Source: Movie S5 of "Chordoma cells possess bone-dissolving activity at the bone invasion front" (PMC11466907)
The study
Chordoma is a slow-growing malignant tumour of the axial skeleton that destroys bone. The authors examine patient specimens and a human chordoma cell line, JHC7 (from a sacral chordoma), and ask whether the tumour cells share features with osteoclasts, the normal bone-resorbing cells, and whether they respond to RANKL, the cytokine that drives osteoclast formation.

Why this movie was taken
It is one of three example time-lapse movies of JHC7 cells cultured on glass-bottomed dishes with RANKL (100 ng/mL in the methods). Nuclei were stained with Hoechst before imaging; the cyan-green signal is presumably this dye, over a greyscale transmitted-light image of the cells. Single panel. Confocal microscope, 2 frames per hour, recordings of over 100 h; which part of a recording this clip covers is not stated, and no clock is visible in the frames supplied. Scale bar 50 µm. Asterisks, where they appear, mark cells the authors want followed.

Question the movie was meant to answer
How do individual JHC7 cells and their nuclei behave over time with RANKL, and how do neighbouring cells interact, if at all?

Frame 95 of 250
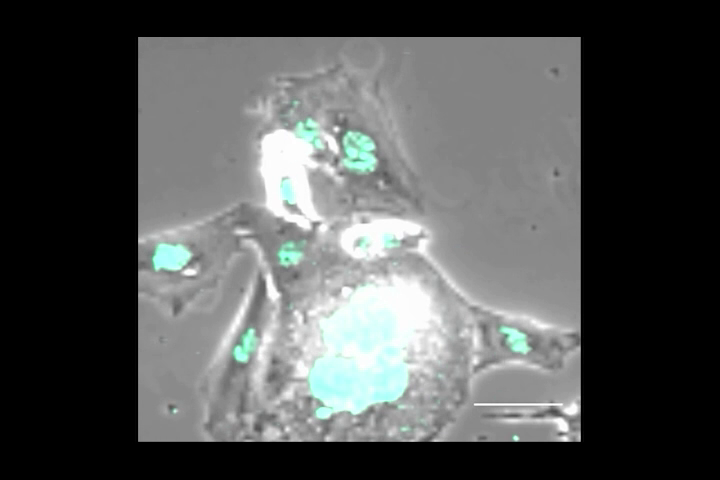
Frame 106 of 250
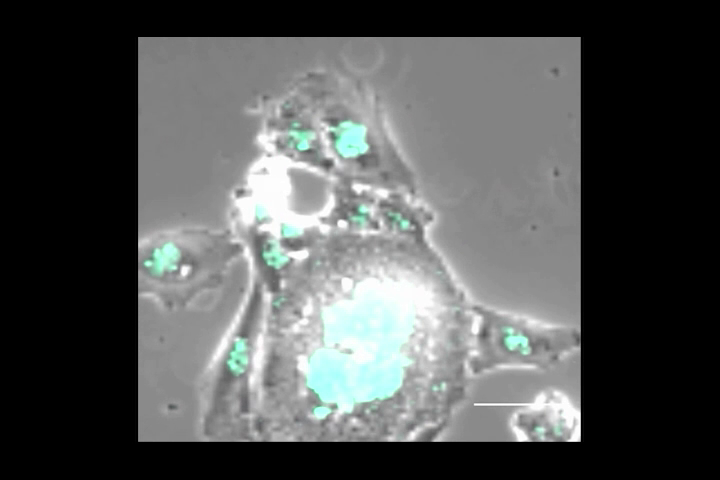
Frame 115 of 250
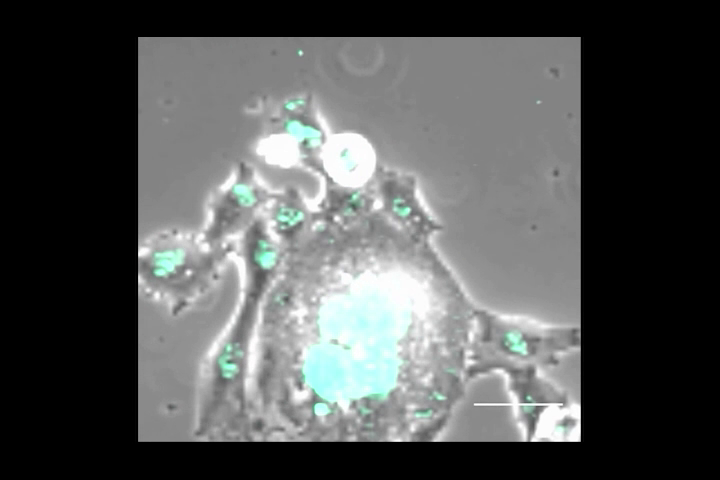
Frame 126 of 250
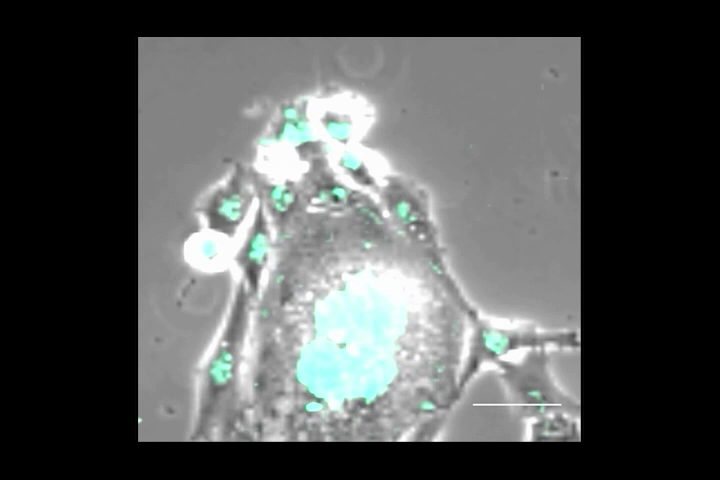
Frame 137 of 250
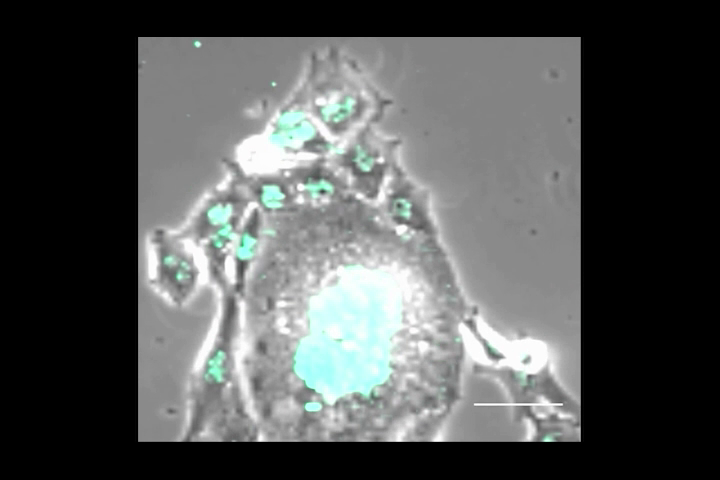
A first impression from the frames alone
A probable fusion product enters one mitosis and returns to two mononucleate-looking daughters. Seen: the spread cell with clustered nuclei became one sphere, showed a single bar-like Hoechst mass, then became two bodies with one mass each. Known: nuclei in shared cytoplasm often enter mitosis together, and mature osteoclasts are generally post-mitotic. Inference: both genomes shared one plate and extra centrosomes clustered into two poles, giving roughly doubled, mixed daughter genomes. This would make tumour cell fusion a reversible route to genome mixing rather than terminal differentiation.

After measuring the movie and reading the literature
Fused tumour cell divides, then its daughters re-merge
In one chordoma cell of one movie, an apparent merger of two one-nucleus cells was followed about 20 hours later by a division into two one-nucleus daughters, which appeared to merge again about 20 hours after that; whether the first partners were related, and whether genomes were mixed, was not tested.

Not tested: spindle poles, DNA content, genome mixing, cytoplasmic continuity, kinship of the founders and any role of RANKL. The movies cannot answer these.

Chordoma cells in this study merge into multinucleate cells, which the authors compare with osteoclasts. The question was whether a merged cell can still divide. One of four followed merged cells did.

The movie holds 113 distinct images, about 56 h. Two slender cells touching tip to tip share one outline from frame 28, and their nuclei approach from about 175 to 37 pixels by frame 41. At frame 106 the nuclear stain is one compact mass. At frames 108-119 the cell is one sphere, and by frame 126 there are two cells with one nucleus each. The sphere is larger than all four mononucleate dividing cells measured, at every threshold tried, but its estimated volume is 1.4-1.7 times theirs, not clearly double. I found no spare nucleus or third daughter. The observation stands, and participation of both nuclei is likely.

Other measurements do not help. My boundary profile did not detect the first merger, because the line leaves the curved cell, and an automatic tracker failed. The founders touched from about frame 4 and may have been sisters, in which case nothing was mixed. Two poles and mixed genomes remain inference.

'Reversible' needs qualification. The daughters' separating ridge fades at frames 210-214 and their nuclei approach, about 20 h after division. The same measure stays at 251-253 in an unmerged sister pair and falls from about 251 to 176 in an annotated merger of Movie S4. This late merger appears to be the event printed as fusion at 59 h in Figure 2C. In Movie S4 the upper annotated fusion also joins cells that had divided from one sphere. So two of four shown fusions join sisters; the ancestry of the other two is not visible. True fusion and late failure of separation cannot be told apart. Figure 2D and Figure S3 plot counts and times without lineage, and the text passages I read do not mention it.

The parts are known in kind. The nearest paper counts bipolar division of fused tumour cells by live imaging; binucleate cancer cells usually enter mitosis; re-fusion of tethered sisters is described for Reed-Sternberg cells. What is left is one chordoma example of the sequence, and a reason to separate fusion counts by ancestry before reading them as osteoclast-like differentiation. Lineage tracking with membrane and midbody markers, with and without RANKL, would settle it.

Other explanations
1. Re-joining of sisters after incomplete abscission, not fusion of independent cells. First merger: about 45%; the founders touch tip to tip from about frame 4, compatible with a persistent bridge, but the movie starts too late to see their origin. A-B: the sister relation is seen; bridge regression or true fusion cannot be separated (about 50% each).
2. Overlap without merger, one cell dividing: about 12%. Against: no second outline or leftover nucleus after rounding, larger sphere. For: volume below twofold.
3. Only one nucleus dividing, or a third daughter in the glare: about 8%. Against: one mass at frame 106, two nuclei afterwards.
4. Multipolar or unequal segregation ending in two daughters: not excluded; 30 min interval and saturated, thresholded Hoechst.
5. Large dividing cell of higher ploidy unrelated to merger: the size alone cannot exclude it; ploidy of all compared cells is unknown.
6. Repeated or spliced frames: rejected.

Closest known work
Nearest, opened: PMC6721694. Live imaging of MGC-803 and MCF-7 cells; of cells made by spontaneous fusion, 23.5% and 9.1% divided bipolarly, 70.6% and 90.9% multipolarly. Same: a fused tumour cell divides in two. Left as new: one chordoma example under RANKL, and re-merger of the daughters, which I did not see in the parts read.
PMC5432067 (opened): states, citing Rengstl 2013, that Reed-Sternberg cells arise by incomplete cytokinesis and re-fusion of tethered sisters. Same as the re-merger; differs in cell type and lacks the prior merger in the passages read. The primary paper PMC3870723 was not available.
PMC7084716 (opened): review of heterokaryon-to-synkaryon transition giving mononucleate daughters.
PMC3208627 (opened): about 86-91% of drug-made binucleate HCT116, H1299 and HeLa cells enter mitosis; extra centrosomes can cluster.
PMC2669054 (opened): in myxofibrosarcoma most multinucleation followed failed cytokinesis.
PMC7938889, PMC3349023 (not opened; abstract listings): osteoclast fission, not mitosis.

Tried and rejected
Splices and repeats: repeats only. Automatic tracking of A and B: failed. Boundary profile across the first merger: uninformative, straight line leaves the cell. Hoechst area as DNA content: rejected, saturated and thresholded. Third daughter: none found. Halo as cause of the size difference: the ordering survives four thresholds, though the exact ratio changes. Division of merged cells in S3 and S4: none; the bright round body near the lower S4 cell at frames 280-293 leaves its two main nuclei in place. Other chordoma papers on this: none found beyond the source.

